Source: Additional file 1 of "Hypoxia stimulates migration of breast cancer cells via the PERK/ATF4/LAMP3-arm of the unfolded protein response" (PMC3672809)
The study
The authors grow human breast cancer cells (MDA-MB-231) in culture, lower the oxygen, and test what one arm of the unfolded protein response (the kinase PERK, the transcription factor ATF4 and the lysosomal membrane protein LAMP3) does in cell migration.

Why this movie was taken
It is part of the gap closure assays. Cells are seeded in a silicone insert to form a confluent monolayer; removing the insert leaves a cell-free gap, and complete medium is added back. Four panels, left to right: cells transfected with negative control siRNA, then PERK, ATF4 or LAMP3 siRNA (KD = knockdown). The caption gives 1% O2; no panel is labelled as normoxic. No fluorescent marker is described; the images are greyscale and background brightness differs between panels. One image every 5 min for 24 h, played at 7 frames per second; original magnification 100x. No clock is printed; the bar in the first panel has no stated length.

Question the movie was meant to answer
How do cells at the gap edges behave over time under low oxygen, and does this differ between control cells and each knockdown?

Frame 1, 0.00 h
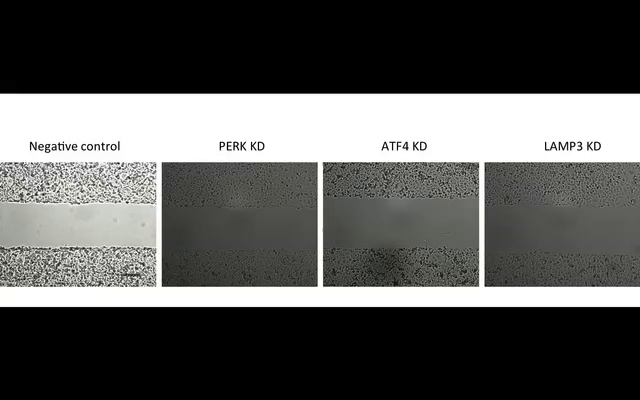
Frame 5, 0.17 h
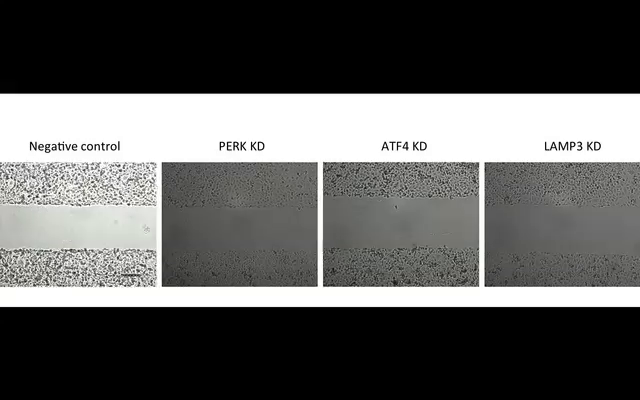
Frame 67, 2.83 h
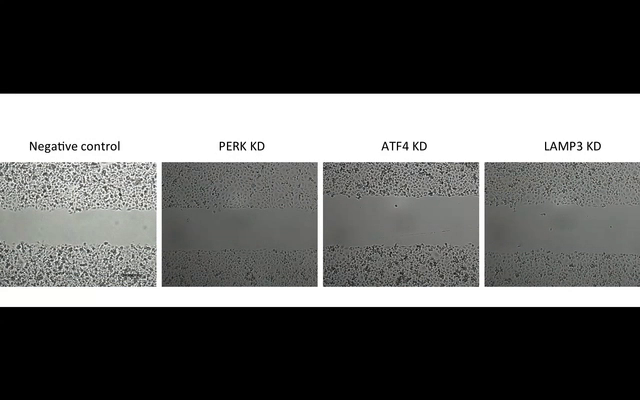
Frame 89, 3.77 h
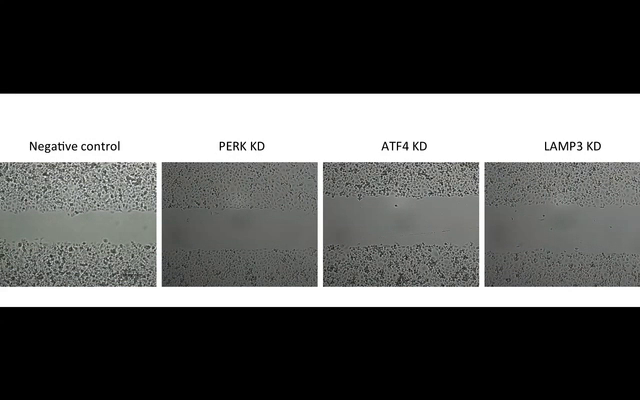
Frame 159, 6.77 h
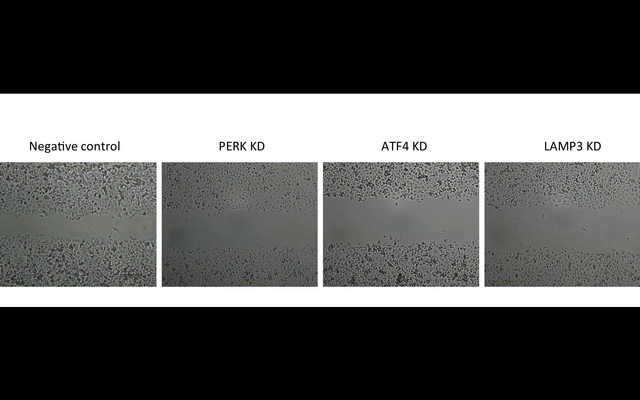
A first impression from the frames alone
The knockdown lag appears within the first 2-3 h, possibly too early to need newly induced LAMP3. Seen: by 2.83 h the control gap is about a sixth narrower, while all three knockdown gaps have lost only a few per cent. The knockdown pace then stays nearly constant to 24 h. Established: hypoxic PERK-ATF4 signalling raises LAMP3 by transcription and protein synthesis, which normally takes hours. Inference: if low oxygen began near insert removal, the early difference points to basal PERK, ATF4 and LAMP3, or to altered adhesion or health from the siRNA period before filming. If cells were already hypoxic, a hypoxic response could explain it. A steady deficit, with no late divergence or recovery, suggests a state set before the movie starts.

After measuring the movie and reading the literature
Knockdown cells lag within two hours of filming
At 1% oxygen, the filmed breast cancer cells lacking PERK, ATF4 or LAMP3 fall behind control cells at a gap edge within about two hours; the paper's own data show LAMP3 messenger RNA flat after 24 hours at 1% oxygen, which makes new LAMP3 an unlikely cause, while no clear lag in normal oxygen makes general siRNA damage unlikely too.

No test of the cause exists in this material: no protein at early times, no oxygen trace, no stated start of hypoxia and no normoxic movie. What follows separates what is seen from what is inferred.

Seen. After the insert is lifted, all four sheets are level for about half an hour. Control cells then set off and 3 of 3 knockdown sheets barely do, with one field each. By 2.06 h the control gap is at 86% of its starting area and every knockdown at 98%; by 2.83 h, 79% against 96-98%. A second detector gives 84% against 93-97%. Control edge cells shift about 1 px per hour into the gap; all six knockdown edges shift 0-0.2 px, while cells deep in the sheet move by similar, subpixel amounts in all panels. The control is fastest at 1-2 h. The knockdown pace is only roughly constant. Exposure, repeated frames and panel clocks do not explain the difference.

Inferred. The doubt about new LAMP3 is supported by the paper's Figure 3A: at 1% oxygen LAMP3 mRNA is flat at 24 h and up only at 48 h. A brief early peak or a protein change is not excluded. The other half of the reading, damage or poor adhesion set by siRNA, fits badly: in normoxic Figure 5, 5 of 6 siRNAs are at or ahead of control at 4 h and the sixth is about 2 points behind, within error, and survival is unchanged. Best fit is a low-oxygen-dependent need for proteins already present, or priming before filming; transwell effects were largest after 16 h preincubation, and gap-assay Methods are silent.

The early split is already plotted in Figure 5B, D and F, without comment on timing. Unremarked there: 6 of 6 siRNAs close more slowly in hypoxia than in normoxia at 4 h, the reverse of control. I give a true hypoxic brake 20%, because PERK kd2 overlaps, values are read by eye from two experiments, and normoxic closure at 16 h is about 30-37% in Figures 4 and 6D but 75-80% in Figure 5.

Also against: the movie shows slower knockdown fields than the plotted means, LAMP3 kd2 separates weakly, 4 of 6 siRNAs dip, not significantly, in normoxic transwells, and the spheroid movie shows no early LAMP3 lag. Nearest outside precedent is PERK acting on actin without ATF4 in glioblastoma. Deciding test: same-day wells in both oxygen levels, timed onset, protein at 0-6 h.

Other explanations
1. siRNA-period damage, poor adhesion or a simple basal motility need, about 10% as sole cause. FOR: early, lasting deficit; 4 of 6 siRNAs lower in normoxic transwell, not significant; somewhat sparser ATF4 field. AGAINST: no clear early lag in normoxic gap closure, both LAMP3 siRNAs about 67% open at 4 h against 77% for control; survival unchanged. Attachment at time zero was not measured.
2. Well or batch variation, about 20%. FOR: one field per arm; gap widths 38-45 px; movie knockdowns at 24 h are 43, 57, 69% open (PERK, ATF4, LAMP3) against plotted means of about 17, 18-35, 8-43%, so the fields are slower than average; normoxic closure at 16 h is about 37% in Fig 4, 30% in Fig 6D, but about 75-80% for the Fig 5 control. AGAINST: 6 of 6 siRNAs over two experiments are above control at 4 h in Fig 5 hypoxia, LAMP3 kd2 only weakly (about 77 against 65%).
3. True induction of ATF4/LAMP3, fast or during undisclosed preincubation, about 8%. FOR: transwell effect largest after 16 h preincubation; cells from spheroids carry about 3-fold more LAMP3 mRNA and close gaps faster. AGAINST: LAMP3 mRNA flat at 24 h of 1% O2; no preincubation is stated for gap closure.
4. Imaging artefact, about 2%: two detectors, texture matching and eye agree.

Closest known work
PMC3672809 (opened, source): nearest. Same early divergence plotted in Fig 5, LAMP3 kinetics in Fig 3A. What is left as new is only setting these side by side, and noting that knockdown cells are slower in hypoxia than in normoxia.
PMC3114792 (opened, passages): hypoxia raises the migrating fraction of MDA-MB-231 (44.9 to 69.4%, not significant as the authors report) in collagen over 15 h, after prolonged stepwise oxygen reduction; autocrine mechanism, no PERK, ATF4 or LAMP3 test in the passages read.
PMC9223606 (opened, passages): PERK loss cuts glioblastoma migration with less filamin A and F-actin, and ATF4 signalling is not needed for the actin adaptation. A precedent for non-induction PERK action, but no hypoxia, LAMP3 or breast cells in the passages read, and it would not explain the ATF4 and LAMP3 knockdowns.
PMC9280133 (not opened, search result): hypoxic ATF4 induction aids survival of detached mouse mammary cancer cells.
Ten searches showed no paper timing the onset of this effect; openly licensed literature only.

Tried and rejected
Both gap detectors fail on control after about 8-12 h as the gap fills; not used there. Bulk decorrelation suggested knockdown cells rearrange as fast as or faster than control, but contrast and compression differ; replaced by texture matching at several lags (an earlier run crashed). Exposure jump, repeated start frames and unequal panel clocks were rejected as causes. The spheroid movie was rejected as a fair repeat.

